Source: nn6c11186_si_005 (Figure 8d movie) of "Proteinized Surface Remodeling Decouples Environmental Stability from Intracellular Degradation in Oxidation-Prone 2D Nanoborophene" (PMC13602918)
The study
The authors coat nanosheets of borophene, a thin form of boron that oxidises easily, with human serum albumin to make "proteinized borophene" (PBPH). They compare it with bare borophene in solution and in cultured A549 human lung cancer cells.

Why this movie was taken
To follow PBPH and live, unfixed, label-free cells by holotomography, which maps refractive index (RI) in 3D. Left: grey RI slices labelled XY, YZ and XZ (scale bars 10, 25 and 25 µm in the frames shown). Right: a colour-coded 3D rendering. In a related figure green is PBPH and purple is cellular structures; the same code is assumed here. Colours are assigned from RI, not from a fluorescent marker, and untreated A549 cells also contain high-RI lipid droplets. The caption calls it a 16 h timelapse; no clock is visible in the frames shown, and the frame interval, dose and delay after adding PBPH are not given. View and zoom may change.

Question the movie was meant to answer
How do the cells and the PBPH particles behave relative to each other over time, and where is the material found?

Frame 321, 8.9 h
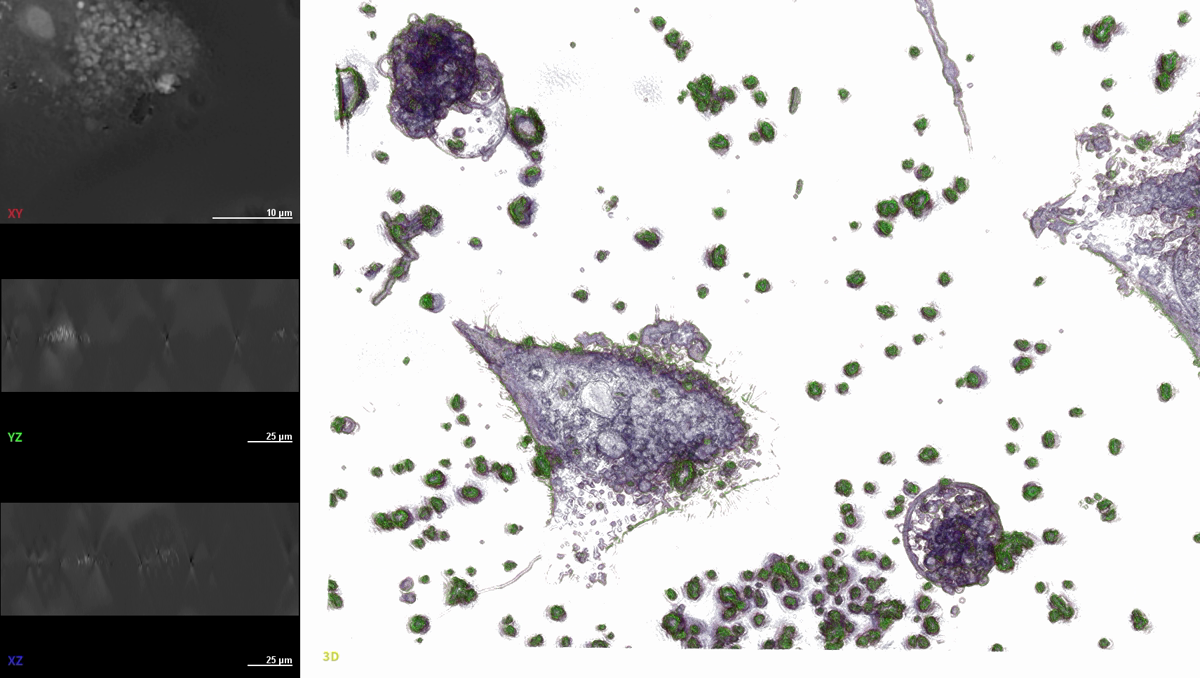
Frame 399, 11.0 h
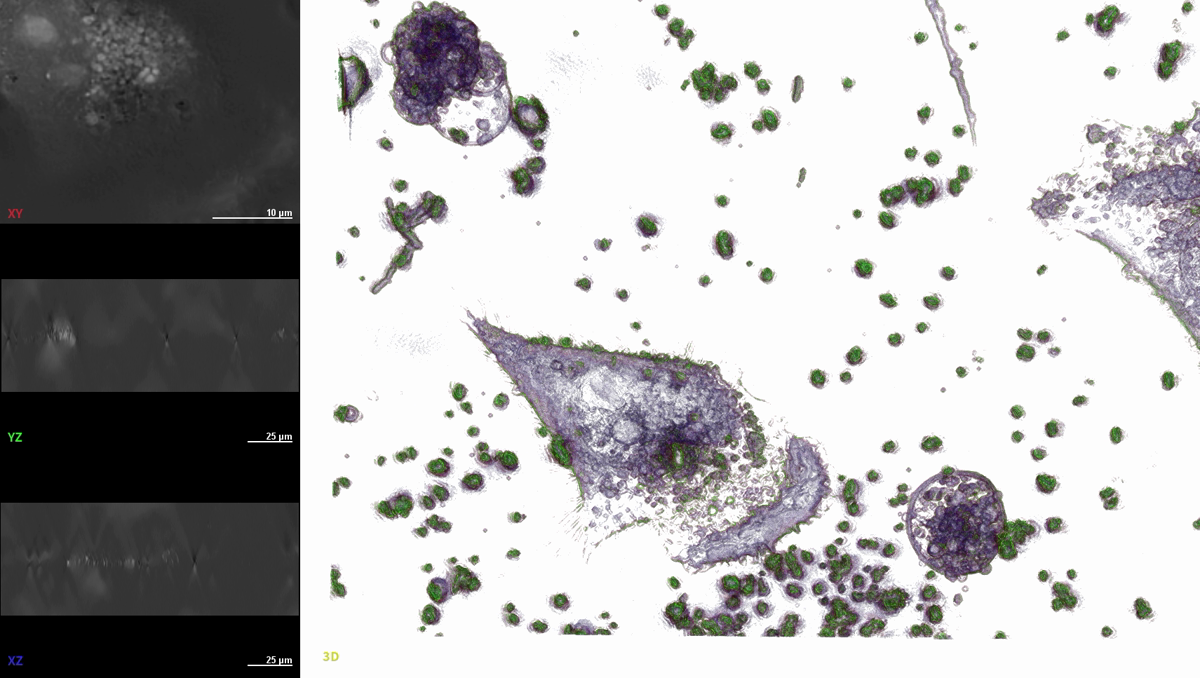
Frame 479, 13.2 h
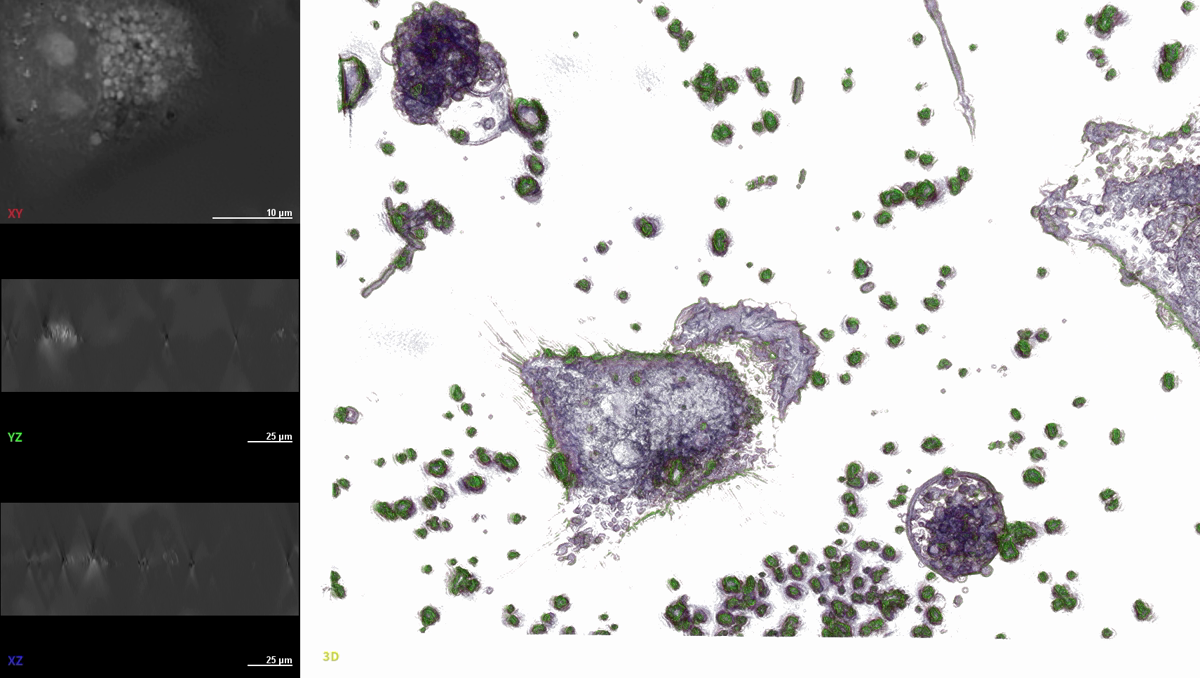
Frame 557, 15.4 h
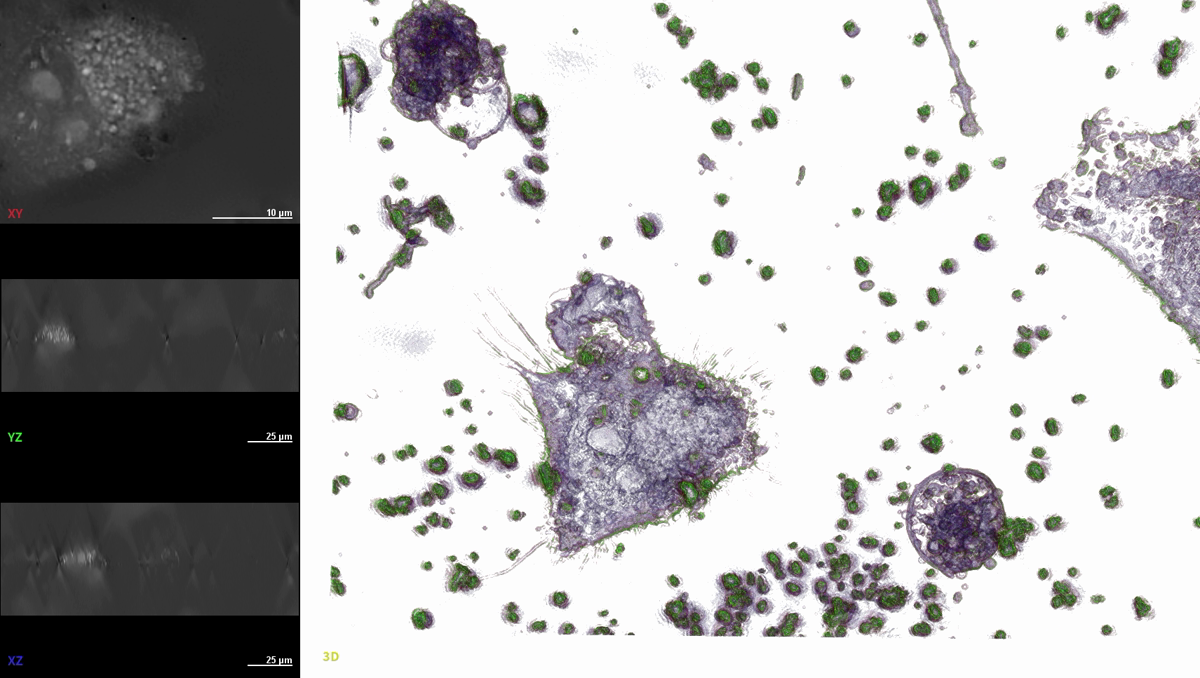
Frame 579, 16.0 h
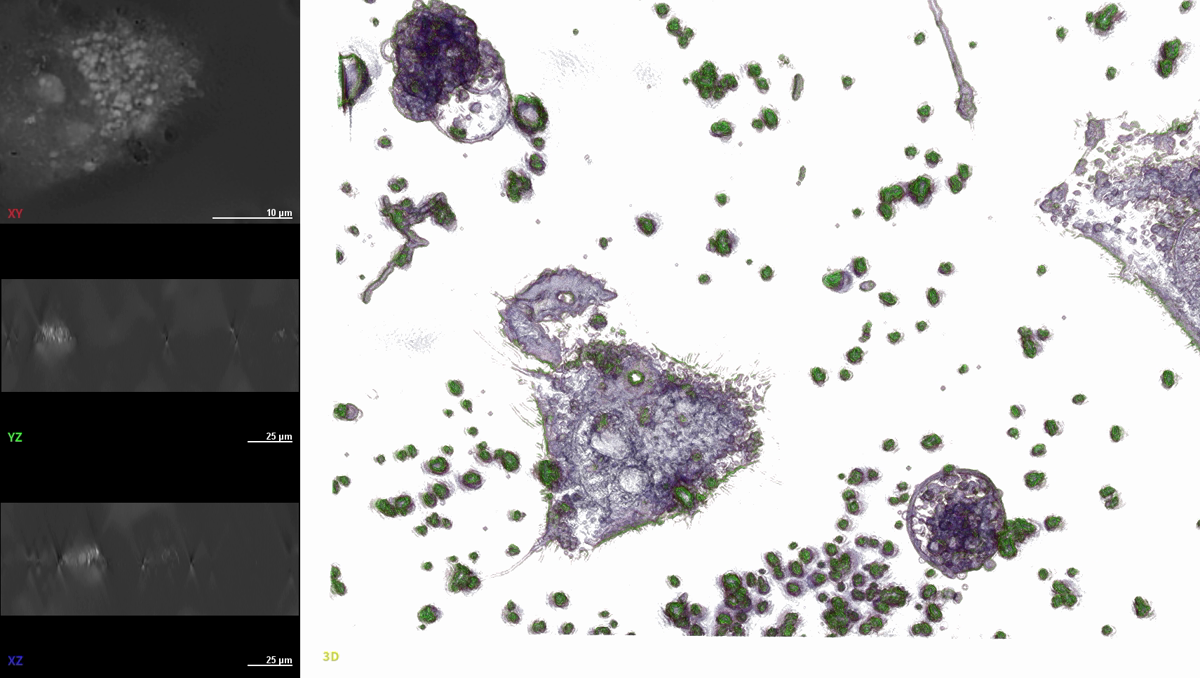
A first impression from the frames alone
A hollow ring beside the ruffle is followed by a smooth low-RI cavity that takes the PBPH code. Seen: a ring stands beside the shrinking ruffle at 14.6-15.1 h, and by 15.4 h a PBPH-coded round cavity lies at the cell margin, still present at 16.0 h. The notes' companion slices place the change within one 2 min step. Inference: closure of a macropinosome, consistent with known ruffle biology, would be a bulk-fluid entry route that could carry small PBPH. The same event shows that low-RI fluid can be displayed as PBPH. A retracting bleb plus a separate vacuole remains possible.

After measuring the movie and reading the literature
Cell swallows a fluid bubble; software colours it particle
In one cell, a roughly 2.5-micrometre bubble of apparently watery content, held in a thin shell at the edge near a rippling membrane, jumped about 3.7 micrometres inward within two minutes, after which the display gave its rim the colour meant for the nanomaterial although no particle was visible in it.

What cannot be tested comes first. There is no fluid tracer, inhibitor movie, full z-stack or boron map, so sealing of the vesicle and entry of PBPH are unproven. The complete sequence was seen once, in one cell.

Ruffling cells can trap medium and draw it in as macropinosomes. The movie shows a hollow ring in three acquisitions, replaced by a cavity just inside the margin. Movie si_004 shows the same cell with a clock: ring at 11:46, 11:48 and 11:50, cavity from 11:52 to 12:00. At 2 min per acquisition the main movie covers about two hours, not sixteen.

A blind detector finds exactly one round low-RI object of at least 1.7 µm in all eight images from 11:46, with no shrinkage. The centre moves about 1 µm per step, then 3.7 µm in one step, against 2 px of substrate shift. The future cavity site was ordinary bright cytoplasm beforehand. The ring is closed in plane in three of three images and its lumen is near medium RI, which argues against a cytoplasm-filled bleb. A cavity lay inside the ruffle at 11:40 and a loop at 11:44, but it is not seen at 11:42 and the detector missed the 11:40 one, so that ancestry is by resemblance. 

I put a macropinosome at about 80%. The order matches published work in which nascent macropinosomes wait at the membrane, then are squeezed inward and become round. A spherical shape alone does not prove sealing. The cavity also falls below medium RI after entry; undershoot in a bright surround is my untested explanation.

The colour claim is narrower than first written. In three of three images tested, green covers 35% of this cavity against at most 4% around it, as strong as two extracellular particles (18-29%); the ring showed no excess (10% against 9%). The green is mainly on the rim, and no grain as dark as a typical aggregate is visible. But a smaller cavity and a ruffle cavity were not clearly green (2-16% and 4%). So the code can mislabel a vacuole; it does not always do so.

Repeats are weak: si_004 is the same data, one other ruffle cavity there was followed by eye, and a ruffling cell in si_012 showed no such event. The source captions this movie 'scavenge and macropinocytosis' but the passages, captions and supplement read do not describe the event; main figures were not available. This is known biology seen label-free once, plus a caution about RI colouring.

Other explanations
1. Retracting bleb plus an unrelated vacuole: about 10%. For: step not resolved. Against: a bleb should be filled with cytoplasm, but the lumen is at or below medium RI; the vacuole site was bright cytoplasm 2 min earlier (94->54); sizes match; 0 other objects of that size at 11:50. 
2. A vesicle above or below the cell, or an internal vacuole changing focal plane, overlapped by spreading cell: about 8%. For: si_004 moves through z, the margin also advances, and the rendering cannot give depth. Against: 3.7 um inward move relative to a static substrate; seen in the main rendering too. 
3. Reconstruction or rendering artefact: about 2%. Against: continuous in 8 acquisitions and in both displays. The green coding itself is a display effect. 
4. Cavity filled with PBPH: under 5% (a rival for the colour only). Against: no grain as dark as a typical aggregate, white core in later renderings. For: its RI is below medium, as the aggregates' is, and sub-resolution sheets cannot be excluded.

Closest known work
Nearest opened: PMC8590015: nascent macropinosomes stay at the membrane in an actin coat, are squeezed into the inner cell, then become round. Same: wait at the margin, abrupt inward move, round vesicle. Differs: fluorescent markers, other cells, no nanomaterial. PMC8355319 (opened): light-sheet movies in macrophages; several macropinosomes per ruffle, becoming spherical before moving off; it also shows spherical shapes that collapse unsealed under PI3K inhibition, so a closed shape alone is not proof of sealing. PMC10669708 (not opened; abstract): diffraction tomography of seemingly empty vacuoles in cancer cells. PMC13602918 (source, opened): macropinocytosis claimed, event not described in the passages read. Left as new: only the label-free RI record of one such event, and the demonstration in one cavity that the PBPH colour can mark a vacuole edge.

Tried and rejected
Counting all slice changes (79, including operator scrolling and zooming) mispredicted frame 203 as #296; the 61-step count from a check replaced it. The main movie's XY inset does not cover the ring, so RI came from si_004. Rejected: the 16 h time scale; a cavity coloured throughout (mainly the rim); the general claim that all low-RI cavities take the PBPH code. The blind detector failed to find the visible 11:40 ruffle cavity, so its zero before 11:46 cannot show that no precursor existed. Searches (titles and abstracts only) gave no direct holotomography precedent for macropinosome formation.

